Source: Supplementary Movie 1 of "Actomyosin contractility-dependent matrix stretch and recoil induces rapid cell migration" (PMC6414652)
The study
The authors electrospin synthetic dextran methacrylate fibres, coated with an RGD adhesion peptide and suspended over wells, so that fibre alignment and stiffness can be set independently. Cells cannot degrade these fibres by proteolysis. The authors film how single cells migrate in them.

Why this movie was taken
It is part of the first comparison of matrix conditions, using untreated NIH3T3 mouse fibroblasts. Clips play one after another, each labelled with its condition: aligned or non-aligned fibres, at low (soft, about 1.4 kPa), intermediate (about 6.2 kPa) or high (stiff, about 22.5 kPa) stiffness. Confocal fluorescence, 10x: rhodamine-labelled matrix fibres cyan, cell cytoplasm magenta, nuclei yellow. Imaging normally began 6 h after seeding, one frame every 10 min. The clock at top left appears to be hours:minutes; it probably restarts with each clip (not stated). Scale bar 100 µm.

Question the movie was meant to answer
How do the movement of the cells, their shape and the fibres around them compare between aligned and non-aligned matrices and between the three stiffnesses?

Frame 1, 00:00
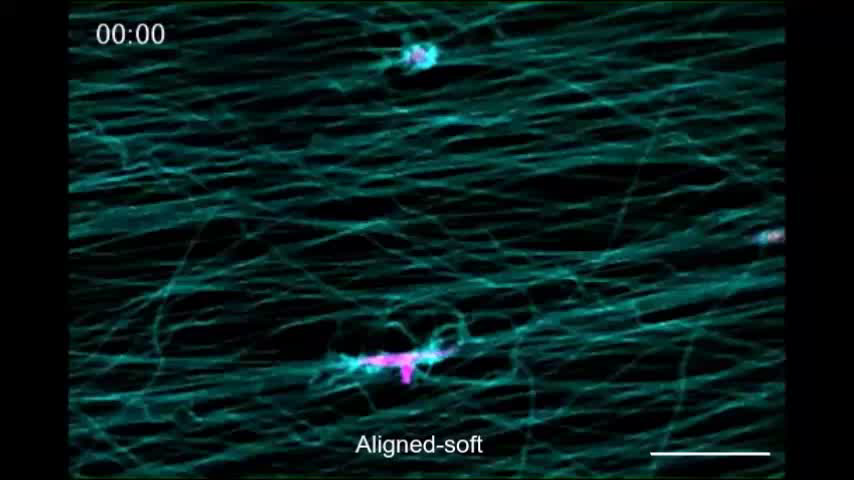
These NIH3T3 fibroblasts sit in a suspended network of synthetic fibres that they can grip but cannot cut. Their integrins bind the RGD peptide on the fibres, and actomyosin contraction pulls on those adhesions. A fibroblast normally migrates by extending a protrusion, anchoring it, and pulling its body and nucleus forward while releasing the rear. Here traction can have two outcomes: if the fibres hold, the cell moves; if they yield, the cell reels them in. The experiment varies alignment, which offers a directional track, separately from stiffness, which sets how far fibres give way.

In this first clip, aligned and soft, the fibres mostly run along one axis, with some strays crossing it. Imaging normally starts 6 h after seeding, and the cells have apparently already remodelled the matrix. One fibroblast has polarised along the fibre axis, spanning roughly 80–100 µm, with a short lobe at its side that could be a protrusion or a separate body touching it. Fibres are bunched at both its ends and curl into loops beside it, as expected if opposing tractions have pulled slack fibres inward. Another cell remains compact inside a dense fibre cuff, which it probably gathered itself, and a third lies at the edge of the field. A single frame cannot show whether any of them is migrating.

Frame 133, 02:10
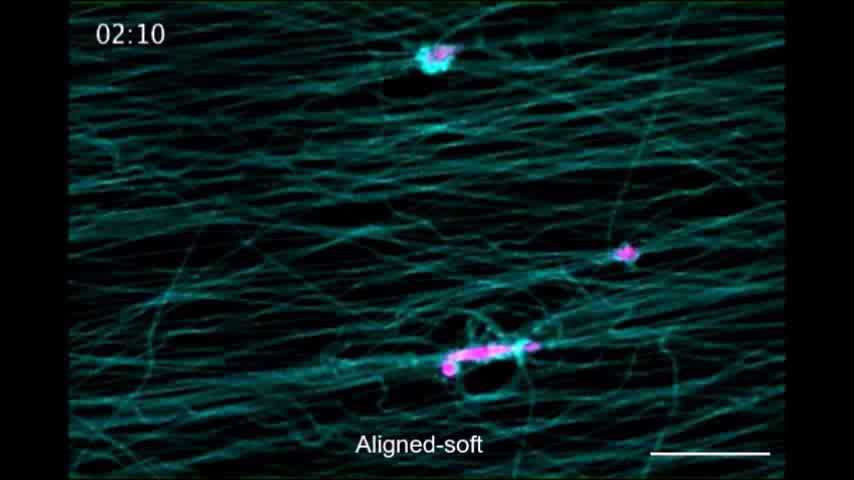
Two fibroblasts are migrating along the fibre axis in bursts, probably because pulling stores tension in these elastic fibres and loss of an anchorage releases it. The elongated cell's leading tip creeps forward along its bundle for two hours while its side lobe hardly advances. Between 02:00 and 02:10 the rear detaches: the trailing fibre clump springs open, the cell's rear jumps roughly 35 µm while its front gains about half as much, and the side lobe is dragged about 20 µm forward and becomes a round body beside the rear.

The cell from the field's edge moves the opposite way along the axis. It advances slowly inside looped fibres, then jumps about 50 µm between 01:10 and 01:20, ending compact as the loops vanish, and slows again. Rear contraction could drive such jumps, but the simultaneous fibre relaxation suggests that matrix recoil helps carry the cell.

The cuffed cell shifts only slightly, still holding its gathered fibres, so reeling in matrix does not by itself produce travel.

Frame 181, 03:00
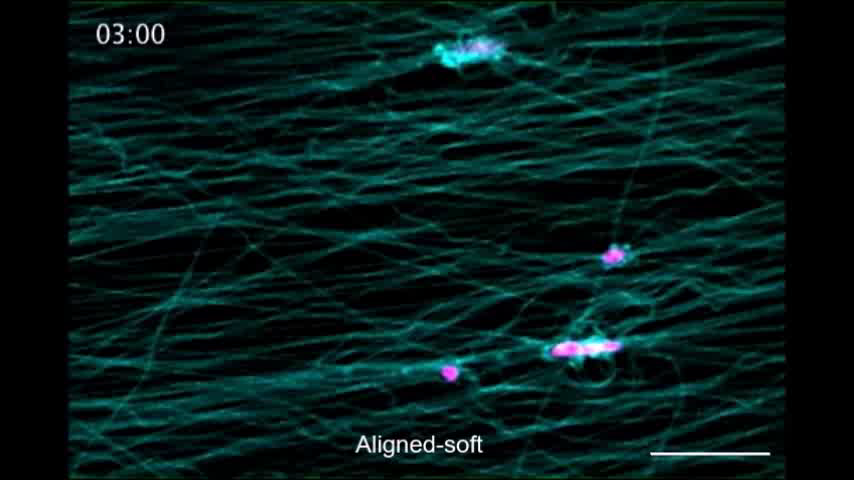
The elongated fibroblast leaves the round body behind and pulls forward along the aligned bundle. By 02:20 its rear has jumped another 40 µm or so while its front advances about 25 µm, consistent with stored tension retracting the tail. It then moves steadily at roughly 1 µm/min, in a shorter spindle. The gathered fibres travel with the body and the large loop beneath disappears, so the cell is probably hauling slack matrix along while its front finds new anchorage. The round body stays where it was and shows weaker nuclear signal than the spindle: a shed fragment fits, though a second, rounded cell is not excluded.

The cuffed cell stays compact until 02:40, then elongates to roughly 50 µm along the fibre axis by 03:00. Its cuff spreads out and nearby fibres curl, suggesting that traction has shifted or released them; a cuff therefore does not trap a cell permanently. The third cell creeps only about 10 µm.

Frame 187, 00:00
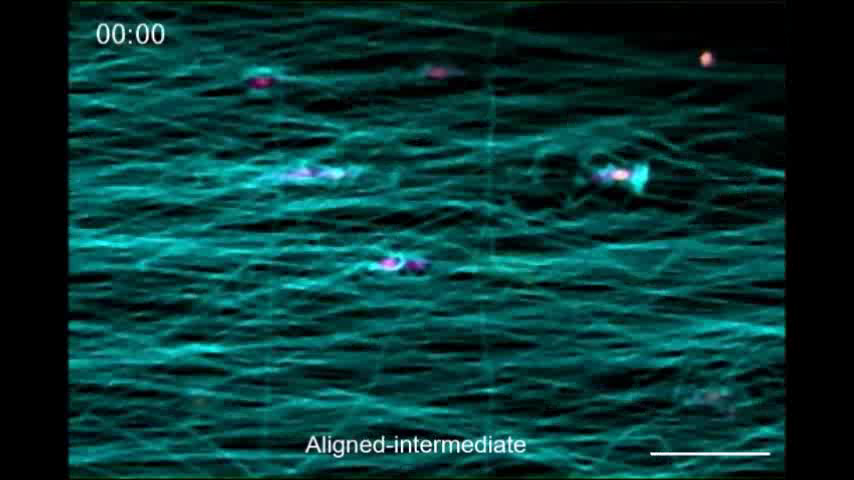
A new clip begins here, with different fibroblasts in aligned fibres of intermediate stiffness, so nothing in it continues from the soft matrix. Fibres about four times stiffer should give way less to the same pull, yet these cells have still reorganised them locally. The clearest case is a cell with a dense fibre clump at one end and, beyond its other end, curled fibres around a cleared gap. It has probably pulled slack fibres toward itself, although some gaps may have been there from the start.

Elsewhere, one fibroblast stretches about 60 µm along the fibre axis with fibres bunched against it. Two cell bodies, or two lobes of one cell, lie in line beside a fibre loop, and a faint cell at the lower side of the field sits among small curled fibres. The two upper cells are compact with little fibre gathered, and one is round at the sparse edge of the matrix, perhaps poorly anchored. Stiffness has therefore not abolished recruitment; whether it changes migration needs later frames.

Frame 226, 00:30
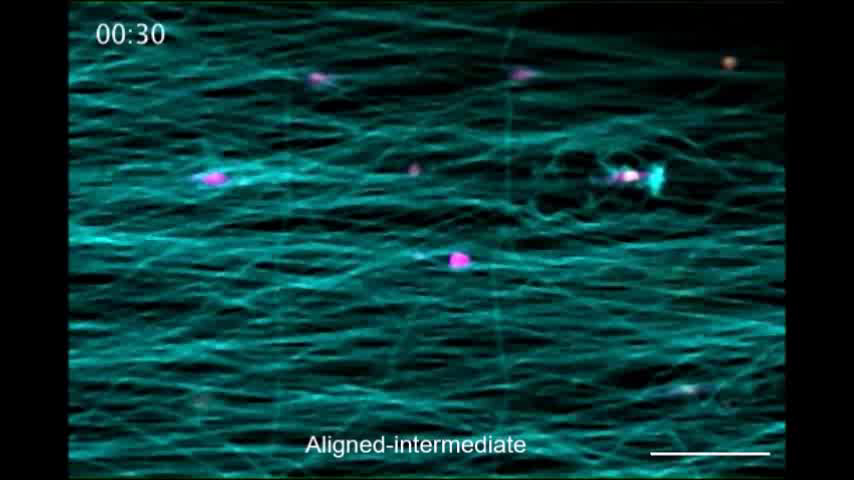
Fibroblasts in this stiffer matrix still travel in fast bursts along the fibre axis, in both directions, and fibre recoil probably helps drive them. By 00:10 the stretched cell has contracted and jumped about 50 µm; it slows to roughly 25, then 8 µm per 10 min, rounding as the fibres bunched against it spread back into long strands. That sequence fits a rear anchorage giving way and releasing stored tension. A small cytoplasm-labelled spot appears beyond its former rear and stays, possibly a torn-off tail or another cell coming into focus.

The paired lobes become one body that moves the opposite way, about 30 µm in the first 10 min and then much less, while the loop opens; they were therefore probably one cell with a fibre across it. One upper cell makes its largest jump, about 40 µm, between 00:10 and 00:20, so the bursts are not synchronised.

The cell with the dense clump barely moves beyond possible drift and keeps its curled fibres, suggesting its anchorages still hold.

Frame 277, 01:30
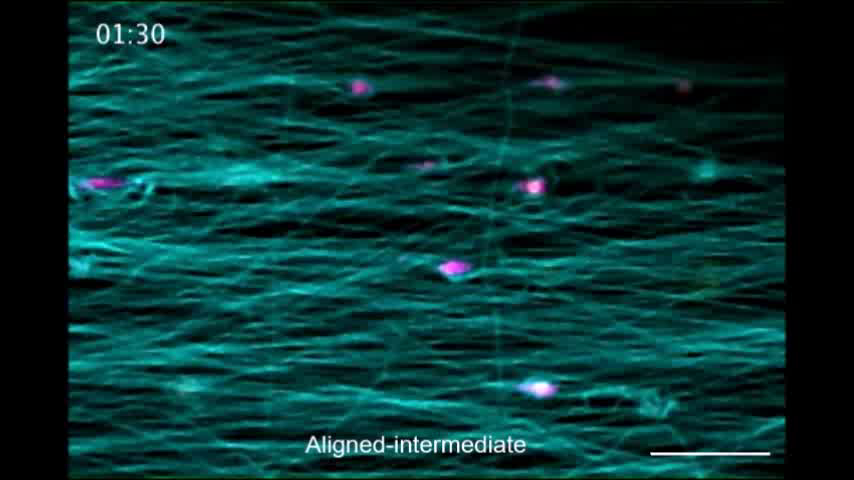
Two more fibroblasts make slingshot-like moves, and here the stored tension is easier to see. The cell with the dense clump first only creeps and stretches away from it, staying attached. Between 01:20 and 01:30 it jumps about 65 µm and becomes compact, while the clump disperses, its remnant recoils about 40 µm the other way, and straight fibres refill the cleared gap. The rear anchorage probably failed, so both ends of a stretched system sprang apart. The round edge cell, static until then, shifts about 35 µm in the same step, perhaps carried by the relaxing network.

The lower cell jumps about 50 µm by 00:40, then crawls at about 1 µm/min with a fibre clump following; as it speeds up after 01:10, the clump falls behind on lengthening strands but is still being drawn toward it. The leftward cell leaps about 43 µm between 00:50 and 01:00, slows, elongates and gathers curled fibres behind it, probably reloading. The central cell stays nearly in place.

The small spot has shifted and elongated, so it is more likely a cell than a torn-off tail.

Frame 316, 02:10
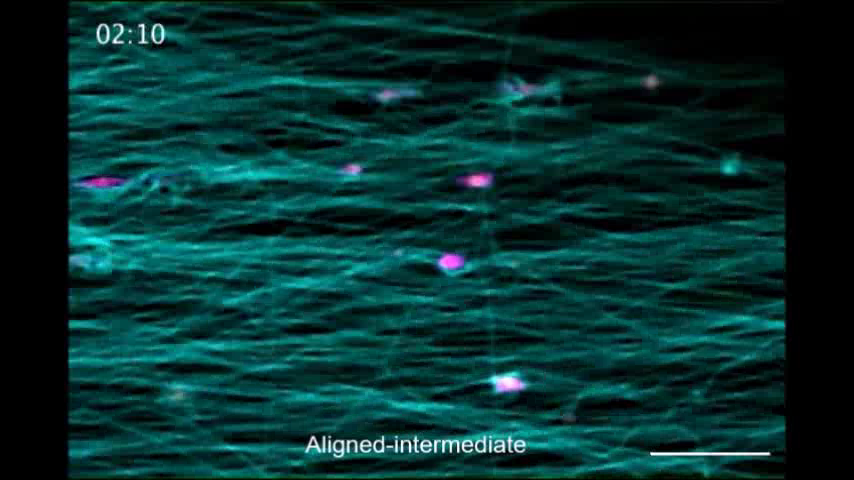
Traction is winding up new tension in one part of this network while it discharges elsewhere. The upper cell nearest the sparse edge stretches to about 45 µm by 01:50, then curls straight fibres into bunches at both ends by 02:00. This is recruitment seen forming at intermediate stiffness, not inferred from existing gaps. Both neighbours along its axis shift about 25 µm toward it: the round edge cell, probably towed through shared fibres, and a cell that also elongates toward it and so may be crawling.

Nearby, a small cell creeps beside looped fibres, then leaps about 55 µm between 02:00 and 02:10 as the loops vanish. The cell behind it jumps about 20 µm the same way, suggesting shared fibres couple them.

The lower cell advances about 40 µm by 01:50 with its clump following, so the two are still mechanically connected. When the clump disperses by 02:00, the cell slips back about 15 µm: release does not always propel a cell forward.

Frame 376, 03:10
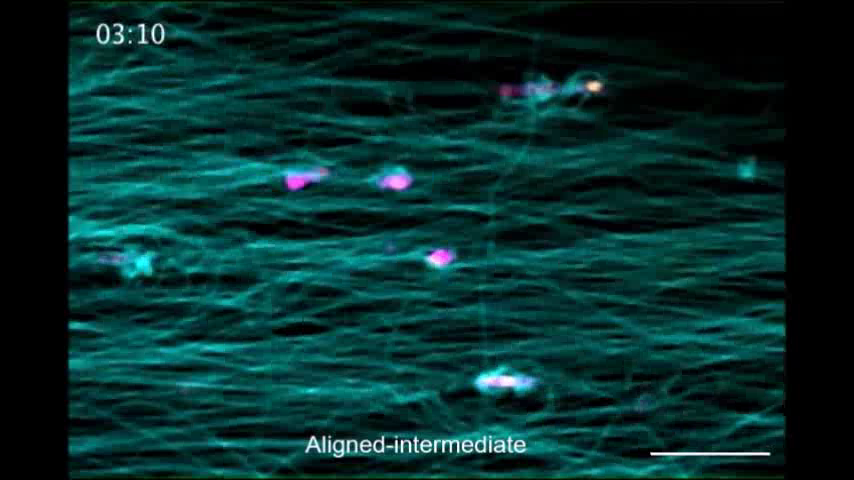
Fibroblasts are now converging instead of only jumping past one another, probably because traction is transmitted along shared fibres. In the upper row, the cell with gathered fibres shifts less than 20 µm while both neighbours close in. One races about 65 µm by 02:30, then slows; the edge cell comes about 45 µm the other way and stays round, which supports towing. Fibres form loops and clumps between them, so recruitment is condensing matrix and cells together. A crossing fibre is pulled sideways with the middle cell and kinks below it, direct evidence that its pull reaches beyond its own track.

The row below also converges, starting with a reversal. The leftmost cell, which had been working its way leftward with curled fibres behind it, barely moves until 02:30, then is thrown back about 100 µm in the single step to 02:40, past the place where those fibres had curled and now lie straight. Its leading anchorage probably failed, so the matrix it had reeled in carried it backward. It then moves some 45 µm more the same way to meet a small cell, while a third cell comes toward them in two steps. Direct attraction is possible, but mechanical coupling is simpler.

The lowest large cell mostly stays put, elongating inside a thickening fibre cuff: it is recruiting without travelling.

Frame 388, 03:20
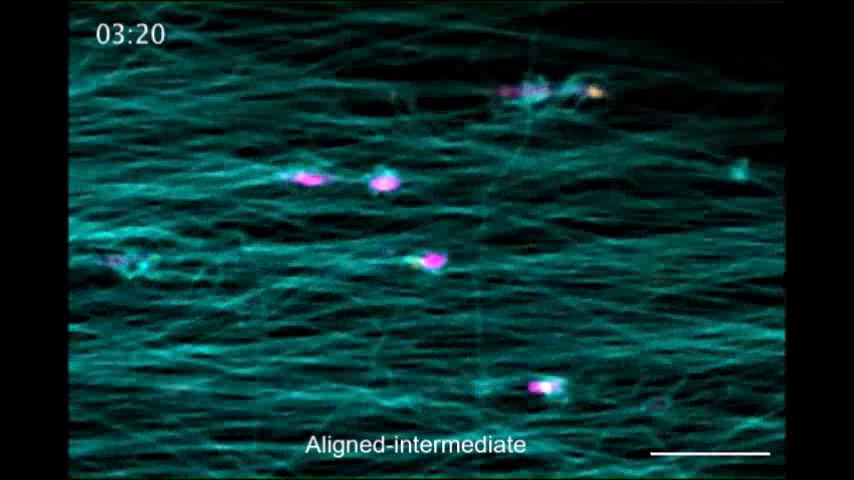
The lowest fibroblast converts recruited matrix into movement. After more than half an hour largely in place inside its thickening cuff, it shifts about 33 µm along the fibre axis within one 10 min step and shortens from a spindle to a compact body. The curled fibres behind it straighten and spread back into the gap, a small fibre clump remains near its former rear, and its remaining gathered fibres sit mainly at the front. Rear anchorage failure with matrix recoil fits best, so this cuff was stored tension rather than a stable trap.

In the middle row, two bodies keep converging: their separation falls from roughly 80 to 63 µm, as both move inward and keep fibres bunched against them. The cell that had met a small neighbour now looks like one spindle, so overlap or close contact cannot be told apart.

The central cell barely moves beyond possible drift. The upper group also holds its position and its loops, which suggests that its opposing pulls are currently balanced.

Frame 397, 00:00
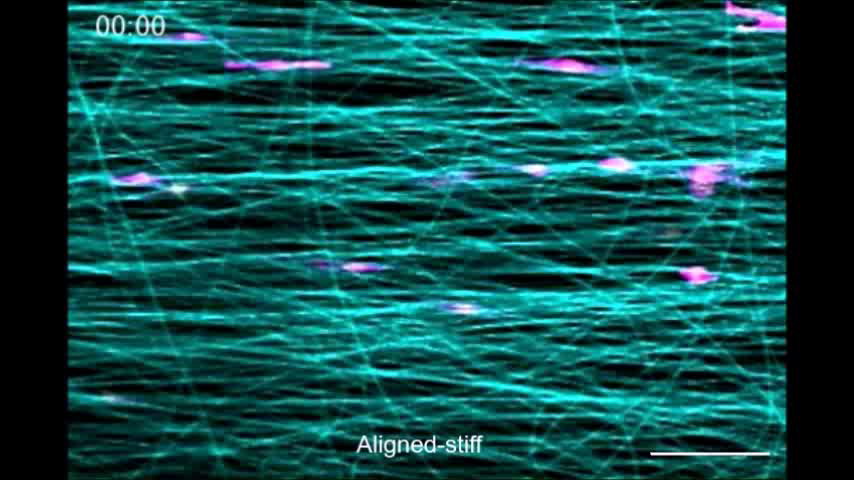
A third clip starts here with different fibroblasts, now in aligned fibres about 16 times stiffer than the soft ones, and the matrix appears to hold against them. Fibres run straight past nearly every cell, including the strays crossing the main axis, without the loops, clumps and cleared gaps that surrounded cells in the softer clips. With imaging normally starting 6 h after seeding, these cells have probably had time to pull, so the likeliest reading is that fibroblast traction is too weak to bend or gather these fibres much.

Firm anchorage can support spreading along the track: two upper cells are slender spindles of roughly 75–90 µm, and another tapers at both ends. Stiffness does not impose one shape, however. Several cells are compact along a shared bundle, and one body, or two overlapping cells, bulges across the axis.

If recoil drove the earlier jumps, stiff fibres should store less releasable slack and bursts should become rarer; later frames can test that.

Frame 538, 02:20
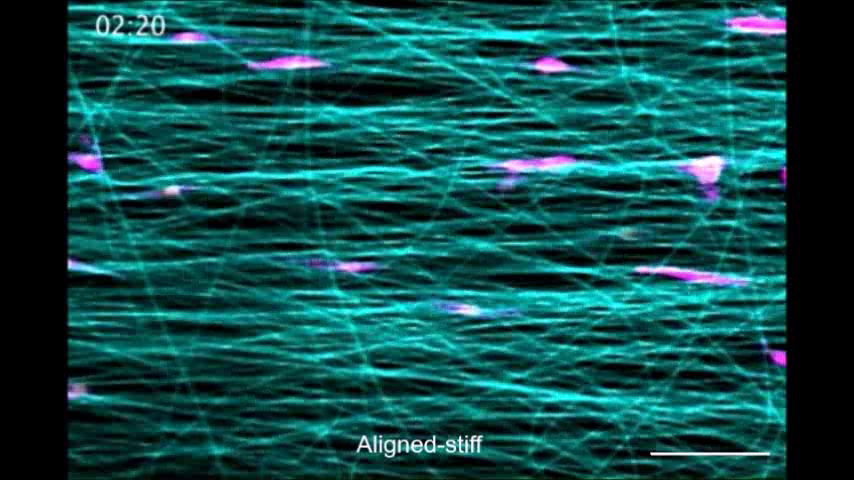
Firm anchorage here lets fibroblasts change shape repeatedly without remodelling the matrix. Fibres stay essentially straight beside both moving and stationary cells, so the recoil-driven leaps of the softer clips are largely absent, as predicted. One upper spindle retracts abruptly into a ball by 00:30, losing about 45 µm of length in a single step with no fibre springing back, then respreads almost in place to about 65 µm; its neighbour retracts the same way by 01:00 and is only beginning to respread. Rounding without division suggests that adhesions let go rather than mitosis. A compact lower cell does the reverse, stretching to about 95 µm while its centre hardly moves, so elongation is not travel.

Some cells do migrate, mostly gradually. The leftmost crawls about 40 µm and extends along a crossing fibre it meets, probably using it as an alternative track. Cells on the shared bundle converge without gathering fibres and from 01:40 look like one long body, so active crawling explains this better than towing.

The bulging body was probably overlapping cells: one emerges by 00:40, a faster step, and later reaches the field's edge.

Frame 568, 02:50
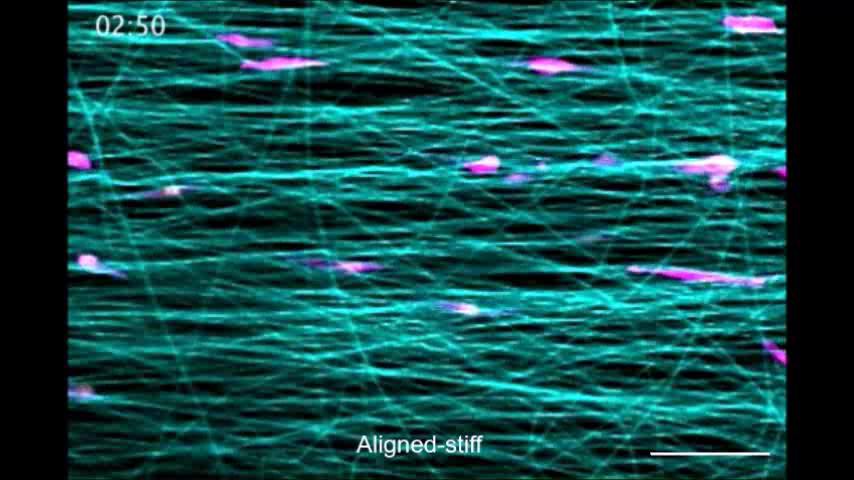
A cell on stiff fibres can also shift abruptly, but here its rear catches up instead of the whole cell leaping. The spindle formed where the bundle cells had met creeps about 12 µm farther from the bulging cell by 02:40; by 02:50 its rear has pulled in roughly 50 µm while its front gains less than 10 µm, so it shortens from about 70 to 30 µm. Small cytoplasm-labelled pieces now lie along the bundle behind it, probably torn-off tail remnants, though one was already a side lobe. The farthest lies about 20 µm beyond where the tail's last thickening had been, so it may have sprung the other way. The fibres stay straight, so the recoil is probably mainly in the contracted cell after its rear adhesions failed; abrupt tail retraction is known in fibroblasts (PMC10881163). The bulging cell meanwhile spreads more along the axis.

Steady crawling continues elsewhere: the upper left cell pushes its front out nearly 40 µm by 02:30, then draws its body after it, 40–45 µm in all, closing on the nearby spindle. The lower right spindle lengthens to about 120 µm with little net travel, and the rounded upper cell respreads along the axis. The leftmost cell withdraws from the crossing fibre, so that alternative track was only explored.

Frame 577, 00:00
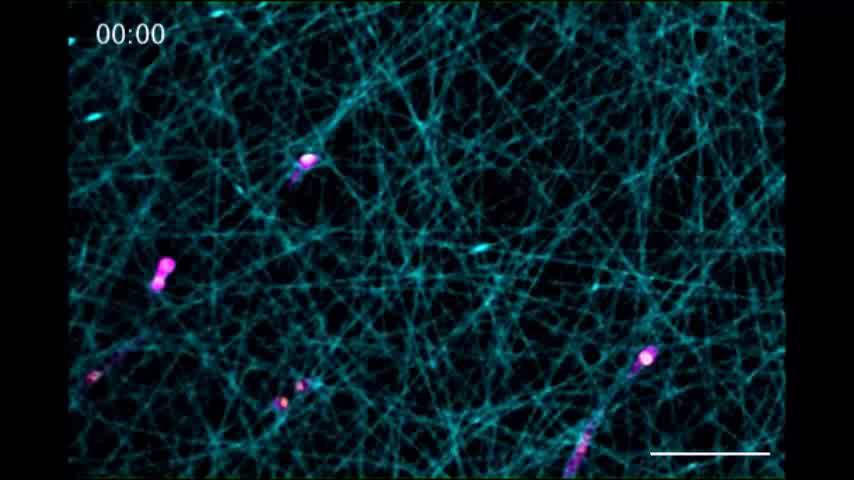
A fourth clip begins with different fibroblasts, now in a non-aligned network. This frame carries no condition label; if the stiffness order repeats, this would be the soft matrix. Fibres cross in all directions, so the network offers no shared track, and a cell's pull is spread over many crossing strands.

Even so, fibroblasts seem to have created or found local tracks. A thick fibre bundle converges on the upper cell, beside a dark gap, and a denser strand band runs between the lower right cell and an elongated cell about 95 µm away. Traction can draw random fibres into line between contractile cells, but these may be pre-existing bundles.

The cells are mostly compact, with short tails. One at the left extends a thin process of roughly 50 µm, and a dumbbell-shaped body could be one pinched cell or two touching. The large loops and clumps of the softer aligned clips are not evident, so recruitment here needs later frames.

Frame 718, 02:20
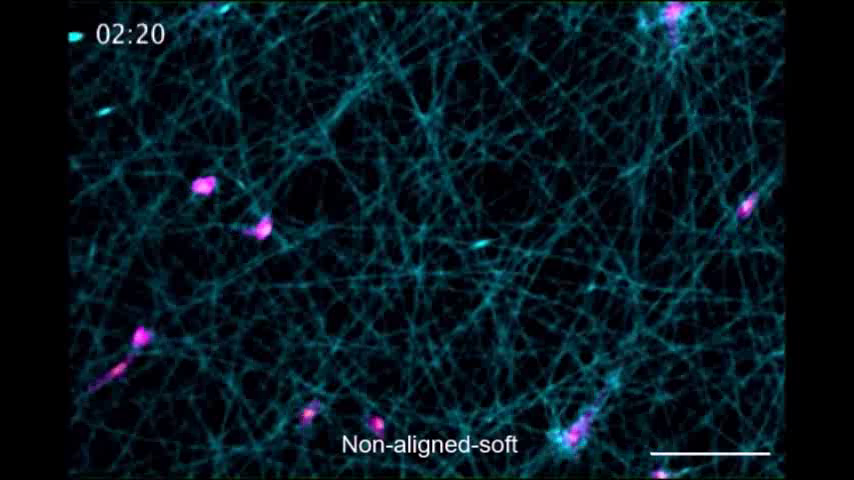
Fibroblasts in this matrix, now labelled soft, travel in many directions and still reel in fibres. The dumbbell was two cells. Its rounded lobes stretch apart over a thin strand by 00:40 and lie about 70 µm apart by 01:10, probably daughters finishing division. The right-hand cell also probably divides: it is compact until 00:20, has two equal lobes by 00:30–00:40, and these elongate and part by 01:10, ending about 240 µm apart.

Recruitment is now clear: the elongated lower cell bunches fibres at both ends while travelling little, and a cell entering at the top edge draws radiating strands inward. The small lower-left pair separates, reconverges amid gathered fibres by 01:50, then moves apart again as those clumps disperse, consistent with tension release.

The upper cell crawls about 70 µm away from its bundle, yet the bundle persists, so its current pull is not what maintains it. After 01:50, the left cell's body advances nearly 30 µm along its process, ending end to end with one probable daughter.

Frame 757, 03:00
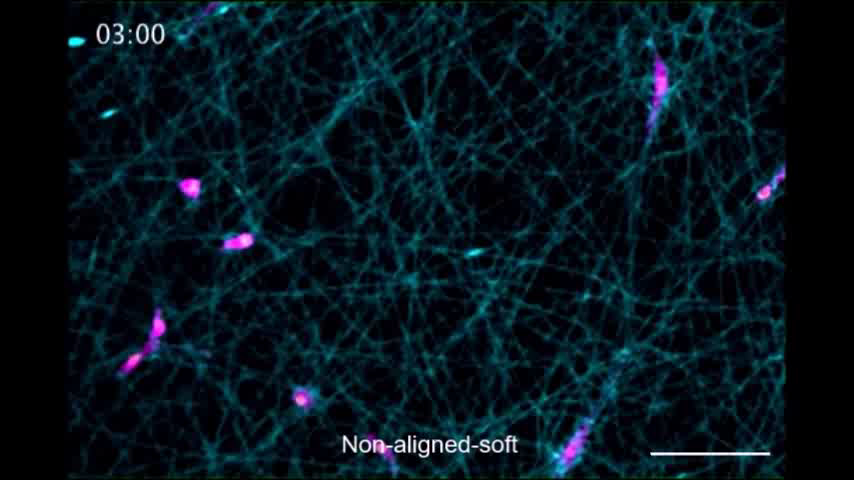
Fibroblasts in this soft, non-aligned network crawl by reeling in fibres ahead and letting them go. The top-edge cell shows this best: it pulls itself into view at about 1.4 µm/min, covering roughly 55 µm. The radiating strands it had drawn together spread out, and new fibres bunch at its front by 02:40. Between 02:50 and 03:00 this bunch disperses while the cell stretches into a spindle of about 75 µm along nearby strands. It does not leap, so recruitment and release need not produce a slingshot; fibres held by many crossings may relax more locally.

A rear retraction is clearer at the lower left, where the trailing cell's long tail shortens by roughly 25 µm in two steps, by 02:40 and again by 03:00. Its body advances only 10–15 µm and now touches or overlaps the probable daughter, which has elongated and turned onto a different strand.

The lower right spindle shifts slightly while its rear fibres draw out into a long band, indicating sustained tension. Above the lower-left pair, one cell extends a process and its body follows by about 20 µm, with little fibre gathering.

